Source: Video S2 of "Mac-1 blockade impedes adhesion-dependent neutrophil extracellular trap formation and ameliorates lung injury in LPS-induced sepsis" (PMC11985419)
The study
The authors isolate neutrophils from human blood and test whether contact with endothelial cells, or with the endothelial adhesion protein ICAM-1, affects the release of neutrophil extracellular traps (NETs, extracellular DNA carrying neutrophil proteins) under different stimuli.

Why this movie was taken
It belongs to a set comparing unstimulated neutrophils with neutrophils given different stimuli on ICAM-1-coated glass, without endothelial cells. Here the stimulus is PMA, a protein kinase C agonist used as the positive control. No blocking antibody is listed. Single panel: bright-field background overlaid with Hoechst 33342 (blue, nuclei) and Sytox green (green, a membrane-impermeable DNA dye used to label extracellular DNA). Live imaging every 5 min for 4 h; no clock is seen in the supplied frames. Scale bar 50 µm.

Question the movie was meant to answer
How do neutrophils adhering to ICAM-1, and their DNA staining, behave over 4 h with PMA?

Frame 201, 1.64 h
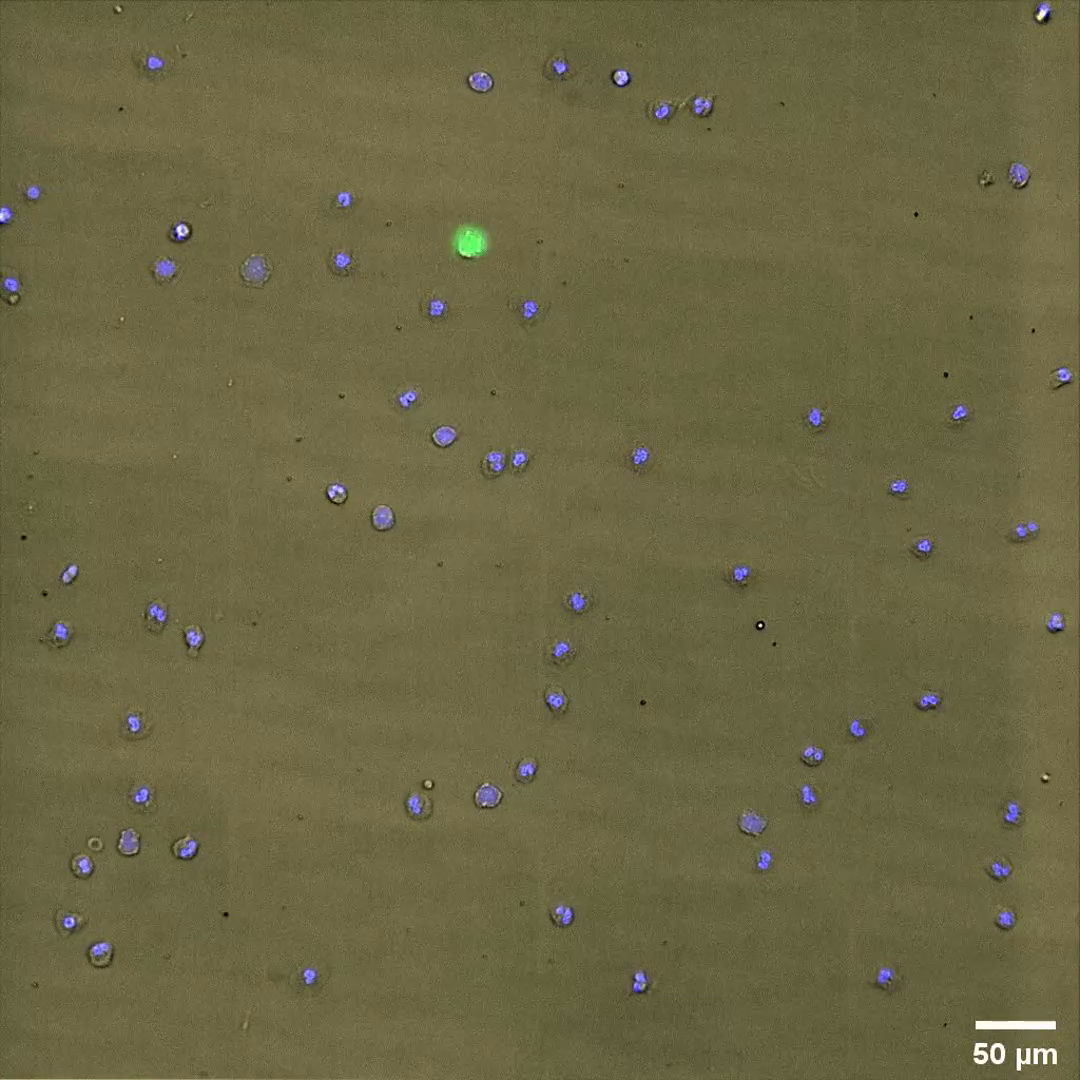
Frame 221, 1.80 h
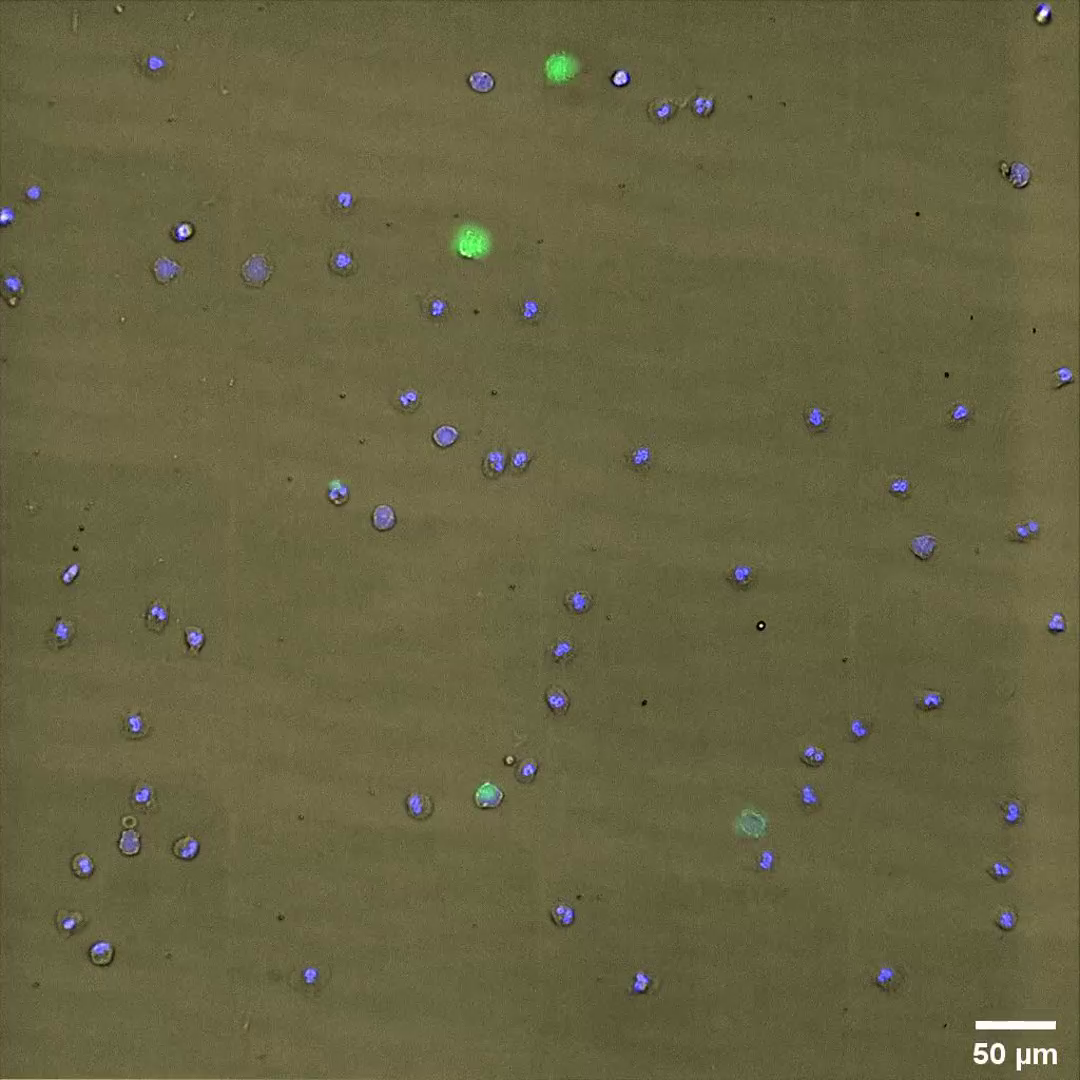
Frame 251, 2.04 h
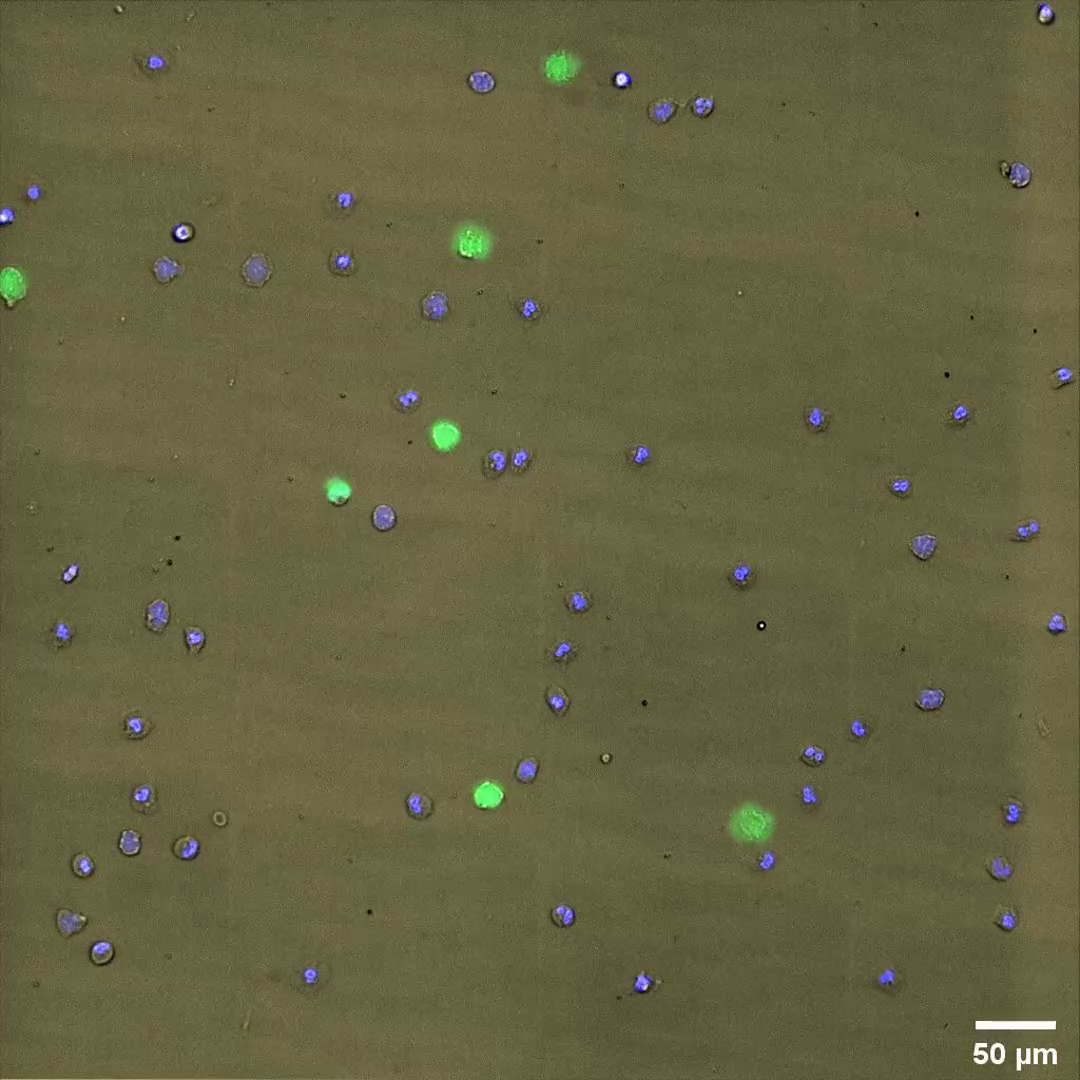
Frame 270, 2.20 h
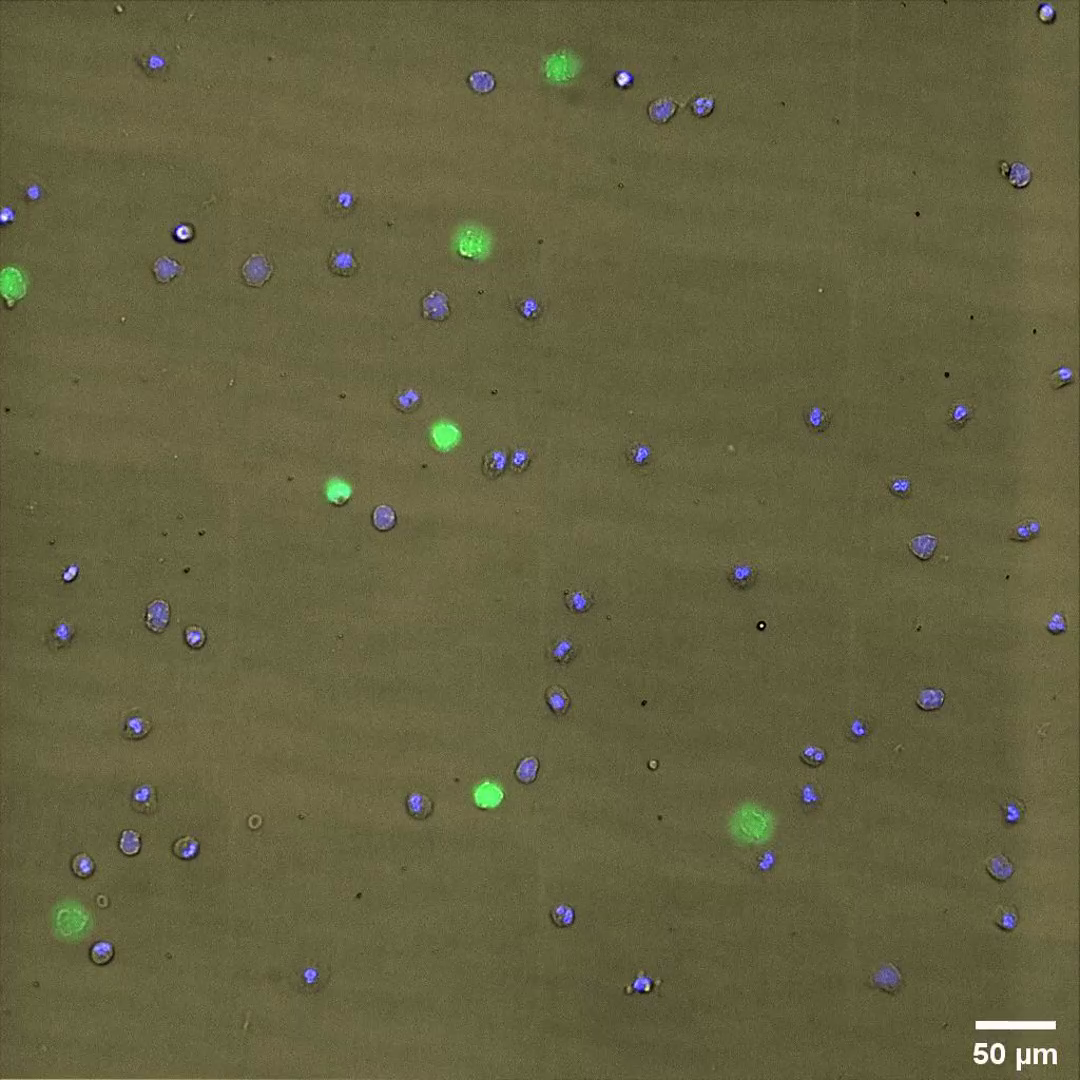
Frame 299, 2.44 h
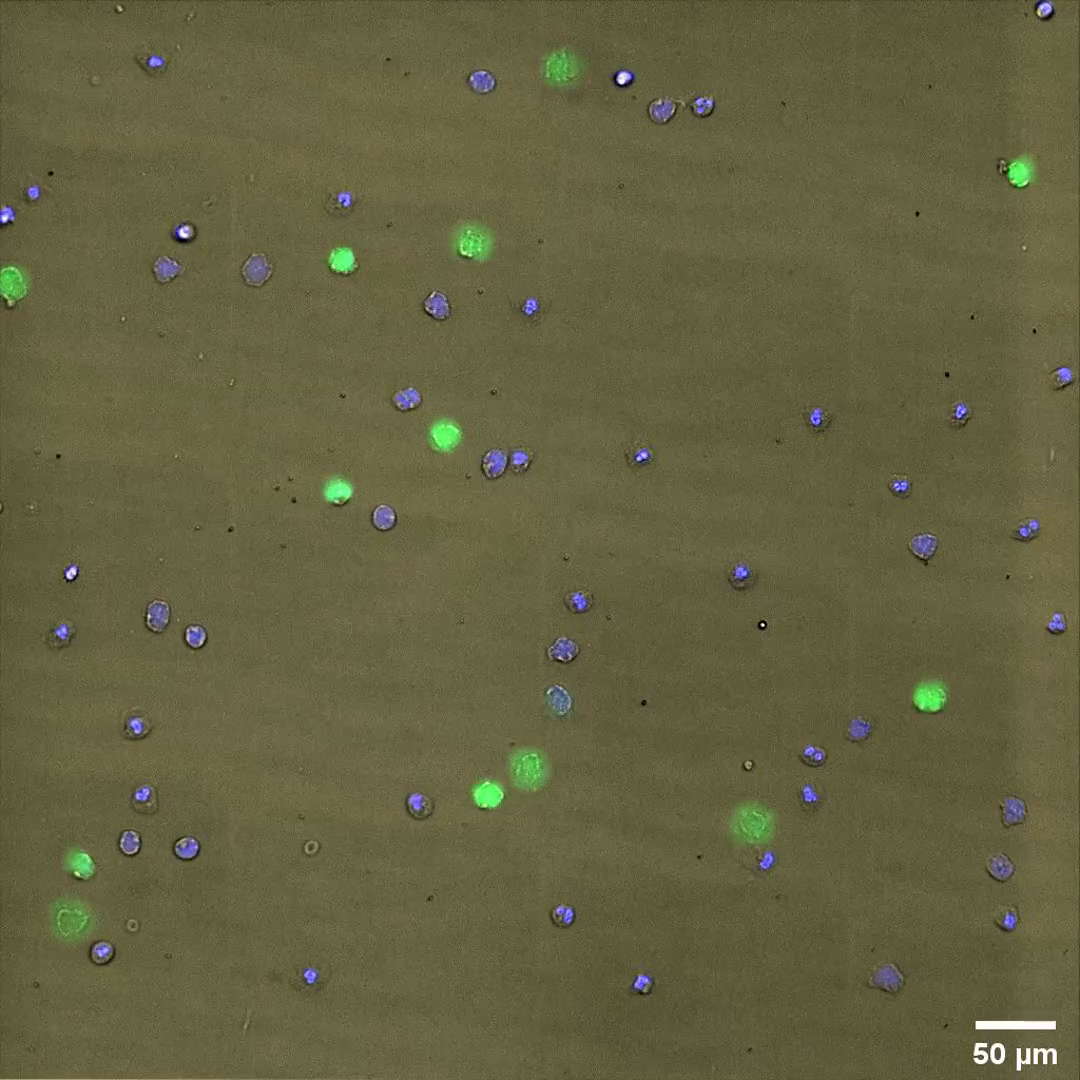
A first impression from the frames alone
Pre-rupture shape and the pattern of Sytox entry seem to predict whether DNA spreads as a cloud or stays compact. Seen: cells rounded with a sharp outline that first stain on one side or in a peripheral patch end as bright, cell-sized bodies. Examples are the left cell of the central chain (1.80 to 1.94 h), the cell right of centre (2.70 to 2.85 h), the cell below centre (3.20 to 3.43 h) and the late lower-right cell (3.68 to 3.89 h). Cells that become dim 25 to 30 µm clouds were mostly flat, irregular or thin-edged, and their first stain was weak and diffuse, or they passed straight to a cloud (1.80 to 1.94 h; 2.40 to 2.51 h; 3.10 to 3.20 h). At least one flat swollen cell near the bottom right stays compact after staining, so the rule is imperfect. Inference: a small local breach may relieve pressure and leave a cytoskeletal or membrane shell that holds chromatin, whereas broad membrane failure in a spread cell frees it. If adhesion sets cell shape, ICAM-1 could affect the kind of DNA release as well as the number of Sytox-positive cells.

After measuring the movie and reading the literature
Leak pattern is an unreliable guide to DNA spread
In one movie of PMA-treated neutrophils, none of 10 cells that first took up dye on one side released widely spread DNA, against 8 of 26 others, but in the paper's second PMA movie 3 of 5 one-sided cells passed the same size mark, so the leak pattern did not predict the outcome there.

The needed tests come first. Whether clouds also begin with a one-sided leak requires imaging faster than one real image per 5 min, and a retaining shell requires a membrane or actin label. Neither exists here, so mechanism is untested. The test that could be run, repetition in the paper's other PMA movie, went against the entry-pattern claim.

Neutrophils given PMA on ICAM-1 end as green bodies ranging from bright and cell-sized to dim and wide. They look like two kinds, but the areas form one continuous range. Eight of 36 isolated cells exceeded 700 px within about 25 min.

In this movie the first reader's pattern is visible. None of 10 cells with one-sided first stain exceeded 700 px, against 8 of 26 others (P=0.076; P=0.039 over an hour). Scored from coded crops, none of 10 round cells did, against 8 of 26 (P=0.076), but over an hour one round cell did and the contrast faded (P=0.39). Automatic circularity showed nothing significant.

One-sidedness is strongly tied to being caught early (rho -0.73). Allowing for that, its link to compactness falls from -0.54 to -0.18; among early-caught cells alone -0.49 remains (P=0.04, n=18).

In the PMA plus anti-Mac-1 movie, 3 of 5 one-sided cells and 5 of 13 round cells exceeded 700 px, no different from the rest, and two visibly one-sided cells became wide. Caveats: adhesion was perturbed, bodies are larger overall, and 27 dim cells were set aside. With that movie's own stricter cut, 0 of 13 round cells spread, and the pooled shape trend is weakly positive (rho 0.26, P=0.03). So a weak shape trend may be real; the entry rule did not hold.

The correlate shared by both movies is how much green is present in the first positive frame (0.63 and 0.44, undivided). This suggests rapid, broad membrane failure in spreading cells, but it may simply be an early reading of spread. Swelling time agrees only when pooled and on the short window most clearly.

The paper reports total Sytox area and intensity, not single-cell fate. The nearest paper opened, PMC10418979, already describes local-pore shoots and destroyed-membrane clouds after PMA. PMC6138659 shows that rounding and single-point rupture normally precede NET release. What remains new is a set of small counts from one field that did not repeat for entry pattern.

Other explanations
1. First reader's model: round shape plus a local breach keeps a shell that holds DNA.
For: main movie 0/10 one-sided (P=0.076; long window P=0.039) and 0/10 round (P=0.076; long window 1/10) above the cut; pooled shape rho 0.26, P=0.03, with no difference between movies.
Against: Video5 3/5 one-sided above 700 px; cells 95 and 51 leak from one side and become wide; its asymmetry trend, once staining level is allowed for, is in the opposite direction (0.34, P=0.05). Shell untested. Likelihood about 0.15; a weak shape trend alone is likelier than the mechanism.

2. Sampling alone: early-caught cells look one-sided.
For: asymmetry versus first-frame share rho -0.73 and -0.59.
Against: trend persists among early-caught main cells (P=0.04, n=18). Likelihood about 0.25.

3. Mac-1-dependent link, lost with antibody.
For: asymmetry relation differs between movies (z -2.8).
Against: one field each, only 5 one-sided cells in Video5, different crowding and exposure, and shape does not differ (z 0.8). Likelihood about 0.08.

4. Two death routes, simple permeabilisation and NET release.
For: several compact cells stained with little nuclear swelling (cells 43, 59, 14).
Against: many compact cells were swollen first; no two-group split in area. Likelihood about 0.08.

5. Chance among many comparisons in one field: about 0.09.

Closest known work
PMC10418979 (opened), nearest. PMA and A23187 neutrophils release DNA as a "shoot" through a local membrane pore or a "cloud" after the membrane is already destroyed (clouds about 10-20%), ascribed to membrane degradation, swelling rate, pressure and F-actin. Same: local versus broad membrane failure as the reason for different DNA forms. Differs: fixed time points, and the local pore ejects DNA instead of retaining it. Left as new: only live per-cell counts relating shape and first stain to area, which did not repeat for first stain.

PMC6138659 (opened). PMA cells flatten, round up, then rupture, often at one point near the long axis and where the nucleus lies close to the membrane. Same: one-sided rupture. Differs: rounding precedes release; final DNA area is not related to shape in the passages read.

PMC6781793 (opened). Spreading area correlates with LPS NETosis and not PMA NETosis; rate, not form.

PMC5529471 (opened). Live Sytox area separates permeable cells from NETs; no pre-rupture predictors in the passages read.

PMC7132277: could not be opened.

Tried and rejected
Two-outcome split: not supported by mixture fit, so withdrawn as a claim. Circularity, solidity, eccentricity, bright-field area and onset time: no significant association with area in the main movie. Edge contrast: lower before clouds in the main movie (AUC 0.21, P=0.014; rho -0.37 after allowing for staining, P=0.03) but not in Video5 (rho -0.06). Summed green versus area (0.49, 0.79): unusable because compact bodies clip at white. The 700 px cut is not equivalent between movies, since Video5 bodies are larger; top-quartile cuts give one-sided 0/10 vs 9/26 (P=0.039) main and 1/5 vs 8/30 (P=1.0) Video5; round 0/10 vs 9/26 (P=0.039) and 4/13 vs 5/22 (P=0.70). Scoring was coded and shuffled, but I had already seen some main cells in a check, so it was not fully blind. Not possible here: faster imaging, membrane or actin label, other surfaces.

